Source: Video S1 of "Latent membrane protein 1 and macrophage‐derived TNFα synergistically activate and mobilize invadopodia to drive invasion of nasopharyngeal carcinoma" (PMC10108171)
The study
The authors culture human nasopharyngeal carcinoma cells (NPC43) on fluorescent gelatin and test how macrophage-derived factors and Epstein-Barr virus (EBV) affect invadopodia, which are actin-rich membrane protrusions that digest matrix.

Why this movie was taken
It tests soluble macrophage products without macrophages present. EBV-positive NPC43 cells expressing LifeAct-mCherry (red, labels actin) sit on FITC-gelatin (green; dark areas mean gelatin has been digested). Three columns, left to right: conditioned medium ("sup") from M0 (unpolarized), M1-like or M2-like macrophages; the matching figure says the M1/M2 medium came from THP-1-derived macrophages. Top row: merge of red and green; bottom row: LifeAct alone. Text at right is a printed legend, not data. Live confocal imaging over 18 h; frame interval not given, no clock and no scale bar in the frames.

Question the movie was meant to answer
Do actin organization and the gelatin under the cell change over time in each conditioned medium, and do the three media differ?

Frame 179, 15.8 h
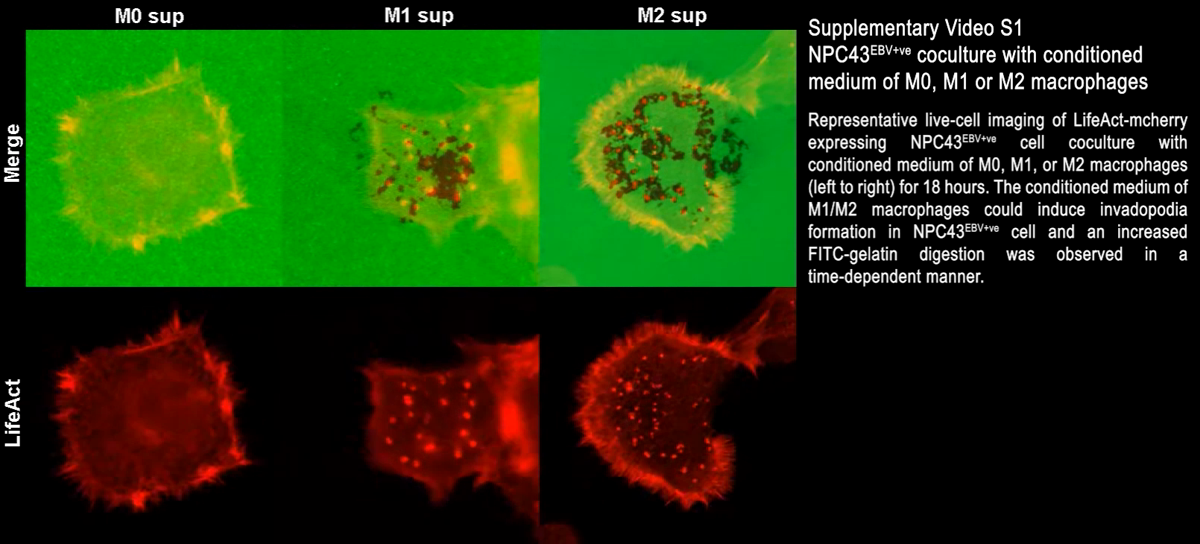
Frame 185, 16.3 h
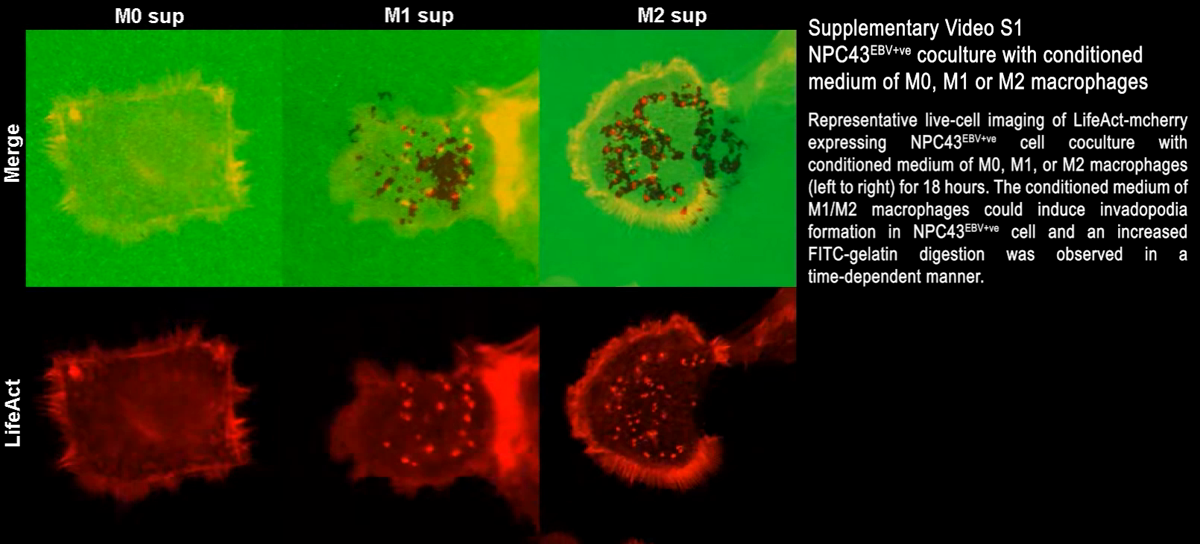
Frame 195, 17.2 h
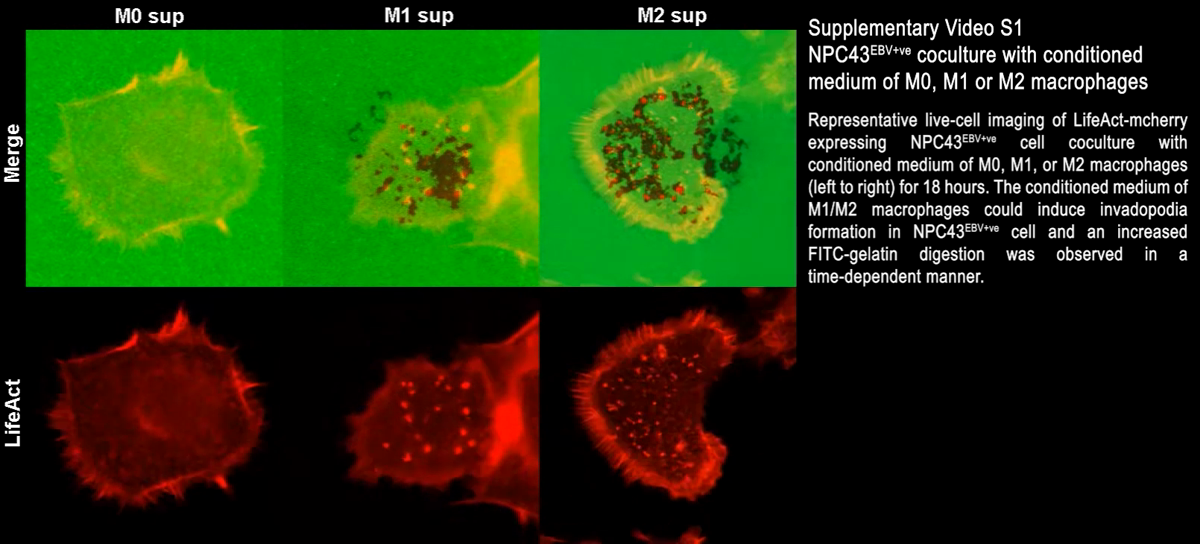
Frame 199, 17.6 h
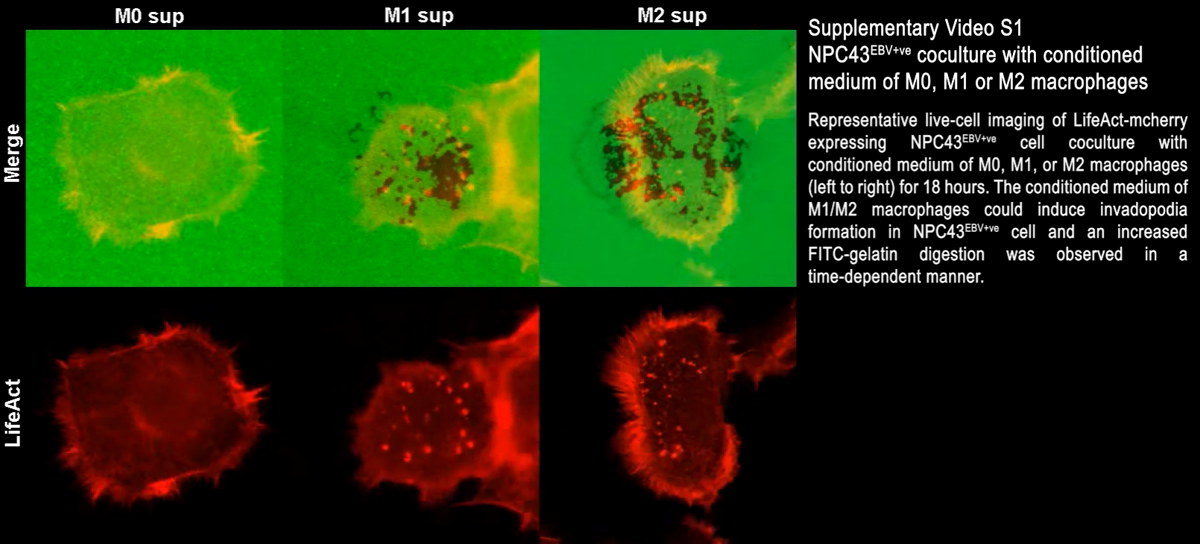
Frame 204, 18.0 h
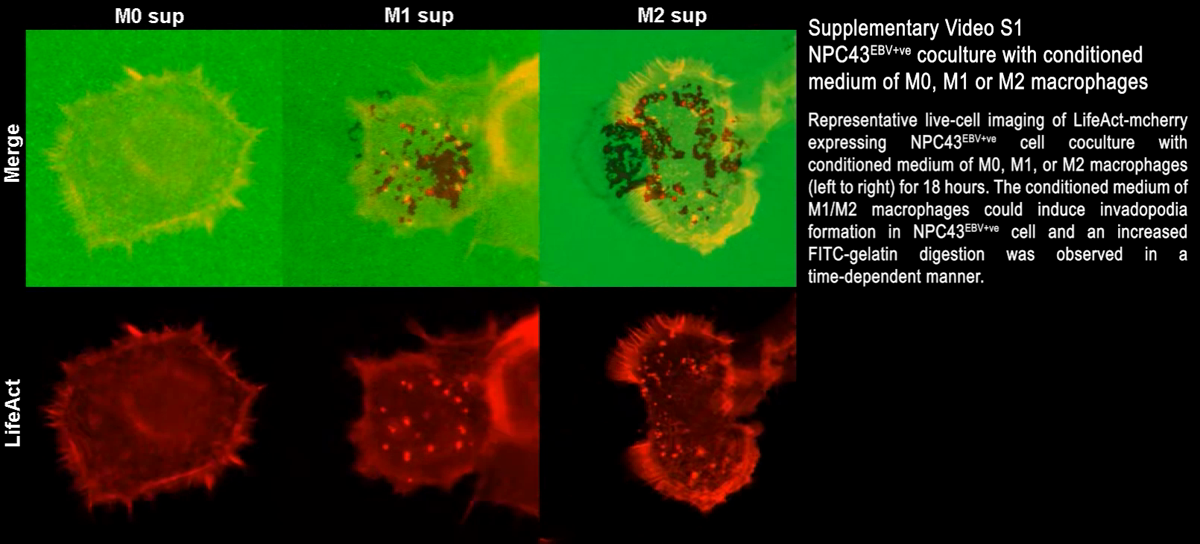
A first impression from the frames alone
The M2 cell gives up heavily digested ground on both sides and ends as two lobes whose waist lies between exposed hole fields. Frames: the M2 cell withdraws the neighbour-facing flank at about 14.7-15.0 h, then its outer flank from about 17.3 h. Both retreats uncover dense clusters of holes. At 18.0 h the two concave sides of the waist face these cleared areas, while the lower lobe rests on sparsely digested gelatin. The M1 cell also drew away from a group of holes at about 5.1-7.1 h. Established: adhesion and invadopodial proteolysis share the same matrix, and matrix loss can weaken traction. Inference: digestion may locally undermine anchorage, so a cell on a thin film loosens its own hold and is steered off spent matrix. Against this, the M1 cell stayed on its largest cleared patch throughout, many M2 cores held for hours over holes, and the neighbour was pulling on one flank. The holes also cover much of the cell base, so any retraction might expose some.

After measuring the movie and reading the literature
Cell leaves, then re-covers, gelatin it digested
One cancer cell drew back from two patches of gelatin it had digested, but within about 50 minutes the first patch was fully covered again, so this single movie does not show a cell driven off matrix it has used up, although the first retreat did fall where digestion was densest.

The tests that would settle the idea, blocking digestion and marking adhesions, cannot be run on these movies, and the one depth-matched test I could add split: for the claim on one flank, not on the other.

Invadopodia digest the matrix a cell also stands on, so a cell might loosen its own hold. The first reader saw this in one M2-medium cell that withdrew from holes on both sides.

Both withdrawals are real, 2 of 2, over holes that stay fixed to about 1.5 px. The ending was misread: at 18 h only 1 of 2 sides faces exposed holes. All 853 right-field hole pixels exposed at frame 194 were covered again by frame 204, at every threshold to within 1%. The inner half was covered by frame 197; the advancing edge is the cell's own until about frame 201, when a neighbour's process joins. As the right advanced, the left withdrew, and the cell shifted right by about 39 px with the neighbour's quadrant left out. That looks like relocation.

Was the lost ground unusually digested? Raw fractions say no, but they include the hole-free rim. Moving the same retreat depths to other angles corrects this. The right retreat exposed a larger hole fraction than 23 of 23 rotations, which goes against my reading, though that flank also touches a neighbour. The left retreat was ordinary: 10 of 19 and 3 of 19 rotations did as much. The left edge also crossed 37-52 px of hole-free rim before reaching holes, in 6 of 6 rows.

Hour by hour, digestion under the rim did not predict withdrawal in 0 of 3 cells (M2 r=0.07, M1 -0.11, S2 -0.04), while planted holes were detected (r=0.36). One of 12 M2 settings reached p=0.02, with other 14-frame settings near 0.05, so a slower bias remains open.

The S2 TNF cell leaves a dense field but returns; gained ground was more digested than lost ground in 6 of 9 intervals, with imperfect masks. The S8a cell retreats from dense holes late, with abnormal actin. M1 keeps its largest patch covered.

Figure 1C prints this cell at 13.5 and 18 h; the passages read do not discuss the retreat. The nearest opened paper reports slower migration while invadopodia are active, not edges against holes.

Seen: two retreats, one return. Untested: cause. Ordinary relocation is most likely (about 70%); loss of anchorage is a minor possibility (about 13%).

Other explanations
(a) Digestion locally loosens anchorage (about 13%). For: right event holier than 23 of 23 rotations; weak positive trends at the 14-frame window; the edge over digested gelatin is dim in 5 of 7 frames tested (f172-194: 39-52 vs 92-98). Against: 1 of 2 retreats ordinary; left retreat began on hole-free rim in 6 of 6 rows; the holes were re-covered; 0 of 3 cells positive at 1 h; dimness absent at f202-204 (90-95 vs 98-100) and expected of any rear. (b) Neighbour pulling or contact release as the main cause on the right (about 12%). For: a neighbour touches the upper right and the right is also the holiest sector, so the two are confounded. Against: does not explain the left flank. (c) Late stress or photodamage (about 5%). For: S8a cell contracts with bright actin. Against: M2 still extends lamellae and area is steady (26,742 px f195, 26,252 f204, neighbour included). (d) Drift or film peeling: excluded by fixed holes.

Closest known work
Nearest opened: PMC10006204. Melanoma cells on fluorescent gelatin slow during invadopodia activity (0.232 -> 0.180 um/min), return to 0.222 after disassembly, and proteins pass to nascent adhesions. Same: LifeAct plus gelatin imaging, migration alternating with degradation. Different: tracks nuclear speed, not edges against holes. What is left as new: a single description of retreat from and return over a cell's own holes. Not opened, listing only: PMC8257581, migration guided by long-lived spatial memory of a cell-modified environment; PMC4378366, haptotaxis on bound gradients; PMC3407216, MMP-2 cleavage of fibronectin promoting melanoma adhesion and migration, which argues proteolysis need not weaken adhesion. Seven searches found no test of local hole density against edge retraction.

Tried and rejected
Drift or peeling (holes fixed). Fixed-centre angular correlations over 7 intervals: r -0.23 to 0.43, rotation p 0.08-0.92. Sector test at 12 settings: 1 below p=0.05. Raw lost-versus-kept hole fractions: no enrichment, but biased by the hole-free rim, so replaced as the main test by depth-matched rotation, which favours the claim on the right and not on the left. Edge dimness over digested gelatin as a rule: 5 of 7 frames, fails f202-204. S2, 9 intervals: gained ground more digested than lost ground in 6 of 9 (for example f218-236 0.168 vs 0.028; f236-260 0.262 vs 0.052), the reverse in 3 of 9 (f98-122 0.008 vs 0.009; f122-146 0.012 vs 0.063; f380-404 0.054 vs 0.215) with imperfect masks.

